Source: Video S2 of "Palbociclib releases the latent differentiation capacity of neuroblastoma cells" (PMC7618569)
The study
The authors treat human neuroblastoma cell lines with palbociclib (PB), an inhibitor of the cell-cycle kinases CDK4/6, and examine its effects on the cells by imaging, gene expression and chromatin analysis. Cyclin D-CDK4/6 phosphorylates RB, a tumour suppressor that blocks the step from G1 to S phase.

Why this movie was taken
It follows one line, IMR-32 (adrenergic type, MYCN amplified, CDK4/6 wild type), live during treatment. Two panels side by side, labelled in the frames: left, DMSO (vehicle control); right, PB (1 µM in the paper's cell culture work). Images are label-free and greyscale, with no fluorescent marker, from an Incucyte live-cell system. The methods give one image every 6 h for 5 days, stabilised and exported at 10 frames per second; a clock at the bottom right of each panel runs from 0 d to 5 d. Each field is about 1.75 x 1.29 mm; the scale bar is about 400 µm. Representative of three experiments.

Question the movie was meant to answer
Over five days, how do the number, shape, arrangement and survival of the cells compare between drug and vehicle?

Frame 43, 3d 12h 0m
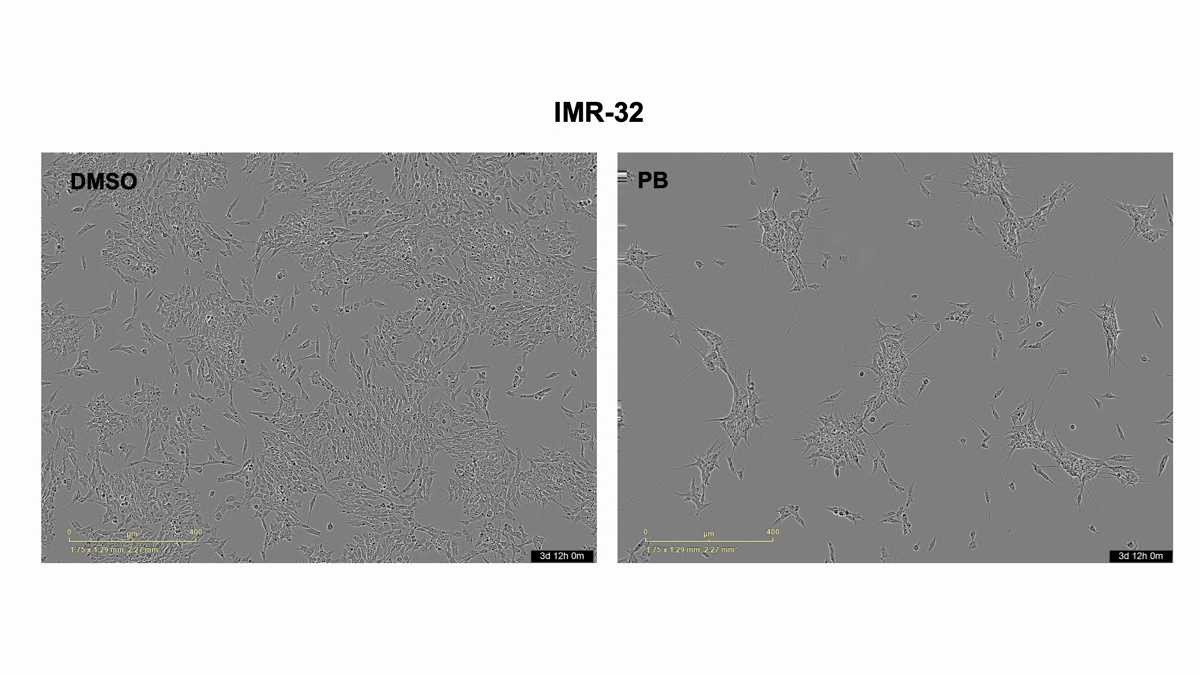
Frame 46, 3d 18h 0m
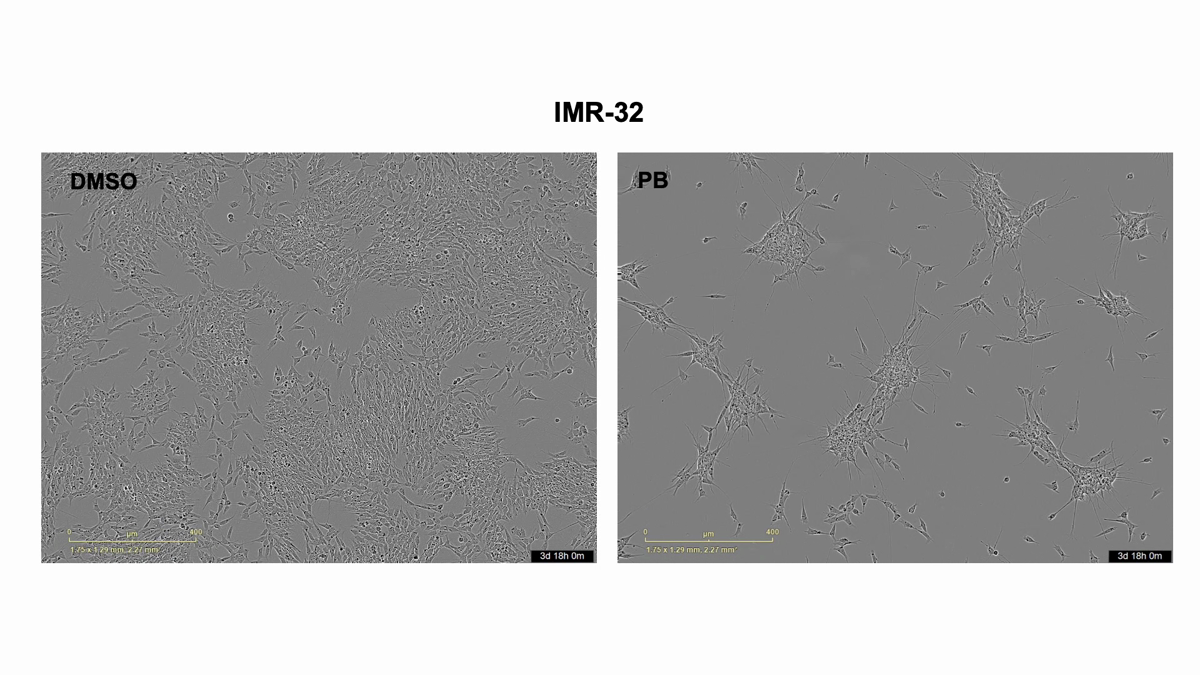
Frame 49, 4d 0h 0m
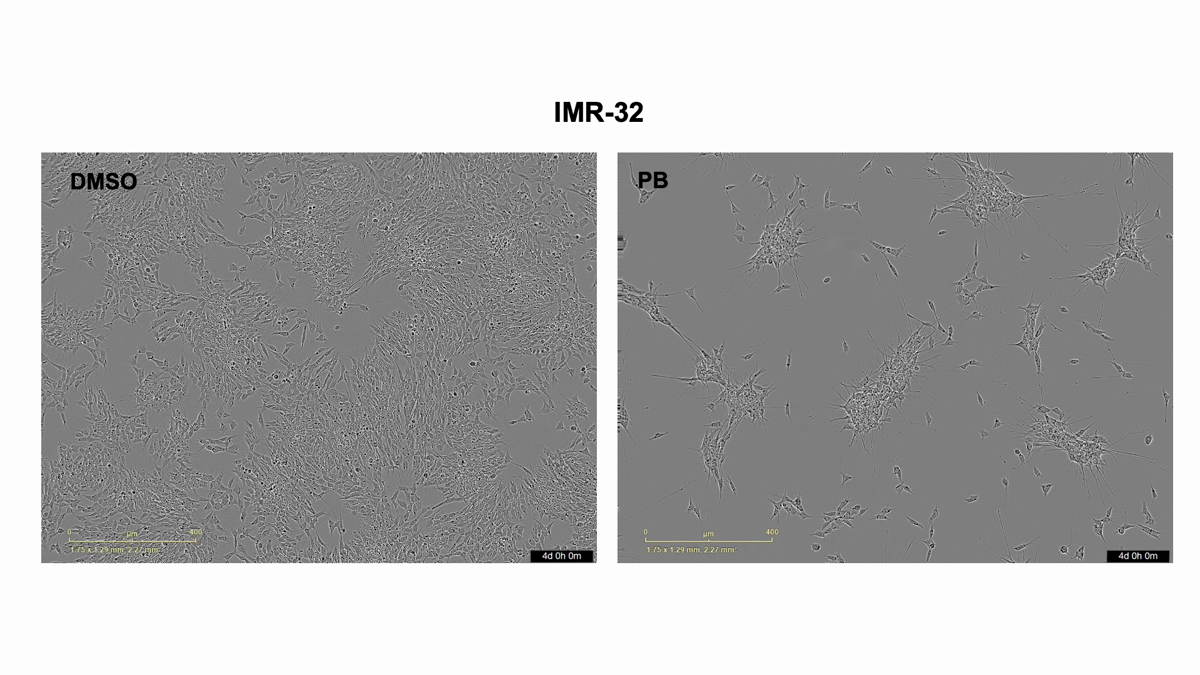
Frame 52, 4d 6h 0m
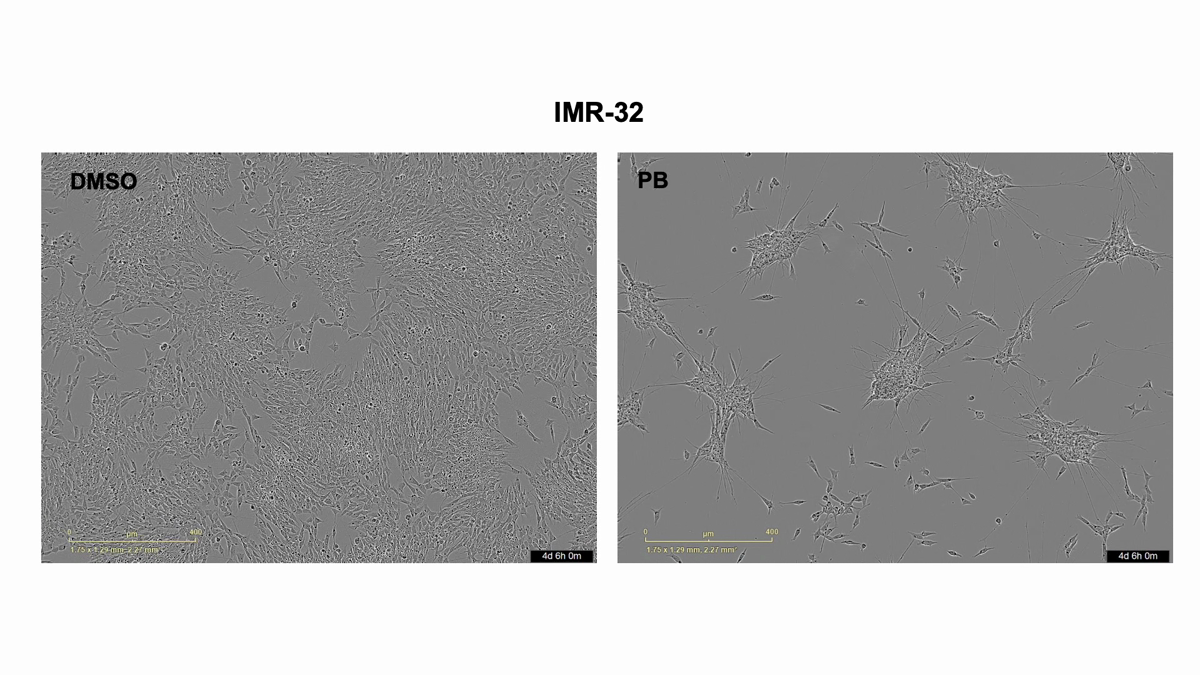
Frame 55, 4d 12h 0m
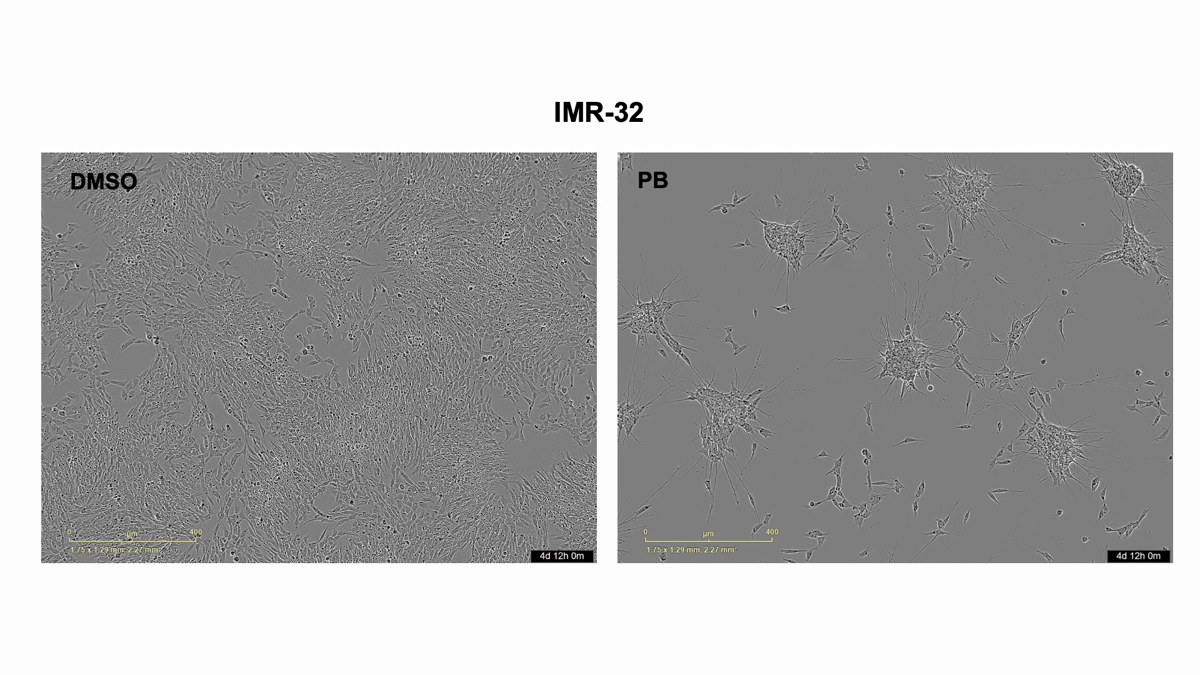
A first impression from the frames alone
PB-treated IMR-32 cells change from flat islands to dense, rounded aggregates, with a late, fairly synchronous transition. Frames: PB islands are loose chains and cords until about 3d 18h to 4d 0h. Several well-separated clusters then become compact within 6-18 h, and near-spherical masses are present by 5d. The delay of about four days is much longer than expected for the kinase block itself. Known: aggregates round up when cohesion and cortical tension exceed substrate adhesion. Inference: prolonged CDK4/6 inhibition may bring on a slow, probably transcriptional, rise in cohesion or contractility or loss of matrix adhesion. Alternatively, clusters may simply round once they pass a critical size. The summary's cross-line comparison (SH-SY5Y and SK-N-BE(2)C did not do this) suggests dependence on cell state.

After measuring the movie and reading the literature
Some drug-treated neuroblastoma islands ball up late
In one movie of palbociclib-treated IMR-32 neuroblastoma cells, about four of seven large islands pull up into dense, ball-like clumps between day 4 and day 5, but none of five large islands does so in a second movie, and the paper already shows such balls at later times.

IMR-32 neuroblastoma cells kept in palbociclib gather into islands linked by cords. In Video S2, late in the movie, some of these pull up into dense balls. In the clearest example two islands fuse at 3d18h. The strip then shortens from axis ratio 0.26 to 0.97 by 4d12h while its footprint falls from 36,000 to 20,000 um2, and it is a smooth ball at 4d18h. Neurites persist, and single cells in the same frames are in focus.

How common is it? At 4d18h, 4 of 7 large islands are dense and convex; at 5d it is 3 of 7 by the mask and four by eye, with a large one still flat. Before 4d12h none is. The rise is therefore late, but neither general nor clearly synchronous. DMSO shows 0 of 34 island-times, though these are mostly younger islands, since DMSO becomes nearly confluent.

The result does not repeat in the only other IMR-32 palbociclib movie: 0 of 5 large islands at 4d18h, after matching contrast. The paper's own day-5 Incucyte crop of this line and drug is also a flat branching network. With so few, non-independent islands the difference is itself only suggestive. SK-N-BE(2)C and SH-SY5Y show no balls in four palbociclib panels. Palbociclib plus retinoic acid gives small compact clumps by eye in one panel, none large enough to count.

The cause is untested. Size alone fits poorly, although one small comparison in S5 goes the other way. A fixed drug clock fits poorly with S5. Time in sparse culture cannot be excluded because no sparse, late, drug-free culture exists. Greater cohesion or weaker matrix adhesion is plausible: related work reports unattached IMR-32 neurospheres with lower fibronectin expression, but under palbociclib plus retinoic acid.

The end state is not new. The source paper mentions cell clustering, and shows IMR-32 domes at 11 days and spheres at 20 and 33 days, absent from the other two lines. What remains is the order of events in one field and a warning that day 5 sits close to the onset, so single representative movies can look very different. Sparse age-matched controls, washout and blocking of integrin, cadherin or myosin would decide the mechanism.

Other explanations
1. Time in sparse culture, medium age or local coating, with the drug acting only by keeping cells sparse: about 20%, not excluded. For: S2 and S5 differ under the same nominal drug. Against: other lines that are also sparse under PB do not ball up, though they may differ for other reasons. No sparse late DMSO exists: foreground is 0.77-0.92 in S2 DMSO at 4-5 d. 2. Critical size alone: about 8%. Against: DMSO islands of 20-60k um2 at 2-2.5 d stay flat; S2 PB area does not predict texture (rho=0.02, p=0.88) and larger islands are, if anything, less round (rho=-0.25, p=0.08). For: fusion precedes rounding in the central island, and in S5 PB larger islands do have higher raw texture (rho=0.65, p=0.04, n=10). Area is not cell number. 3. Fixed synchronous switch at four days: about 7%. For: delay. Against: S5 0 of 5, S1B flat at day 5, stagger over about 12-18 h. 4. Death or detachment debris: about 3%; neurites persist, and the authors report negligible death. 5. Focus or display artefact: about 2%; single cells are sharp in the same frames.

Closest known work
Nearest: PMC7618569 (the source, opened): same line and drug, end state as domes/spheres at 11-33 d. New beyond it: only the order (fusion, then compaction of some islands at 4-5 d) and that it varies between two movies. PMC12676116 (passages opened): IMR-32, PB+RA 10 d, neurite-linked clusters and unattached neurospheres, FN1 down; differs by added RA and no rounding time course found in the passages read. PMC12553970 (passages opened): CDK4/6 inhibitors in SK-N-BE(2)C, artificial spheroids. PMC3222678 (passages opened): hippocampal neurons fuse into clusters under neurite tension; different cells. PMC4448751 (passages opened): enteric neural-crest cells aggregate as adhesion (cadherin-dependent and independent) rises with age; different cells.

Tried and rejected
Loose segmentation merged islands with neurites, gave no trend in median solidity or circularity, and missed the visible ball. A stricter mask detected it. The S5 panels are smaller and lower in contrast, so S5 texture was unfairly low; rescaled on early single-cell texture S5 PB mean texture is 18.7-19.7 at 4d18h against 22.3 in S2, and one elongated S5 island reaches 23.4-25.2, so texture alone does not separate the movies; the dense-and-convex rule does. In S5, frames 58 and 61 both show clock 4d18h, so the script's '120 h' rows for S5 are not day 5. The earlier statement that RA 'lets it occur earlier' is withdrawn: by-eye clumps in one panel, no counted island. The cut-offs (texture 22, solidity 0.9) are post hoc. Some outputs were truncated. Other searches gave no closer paper.

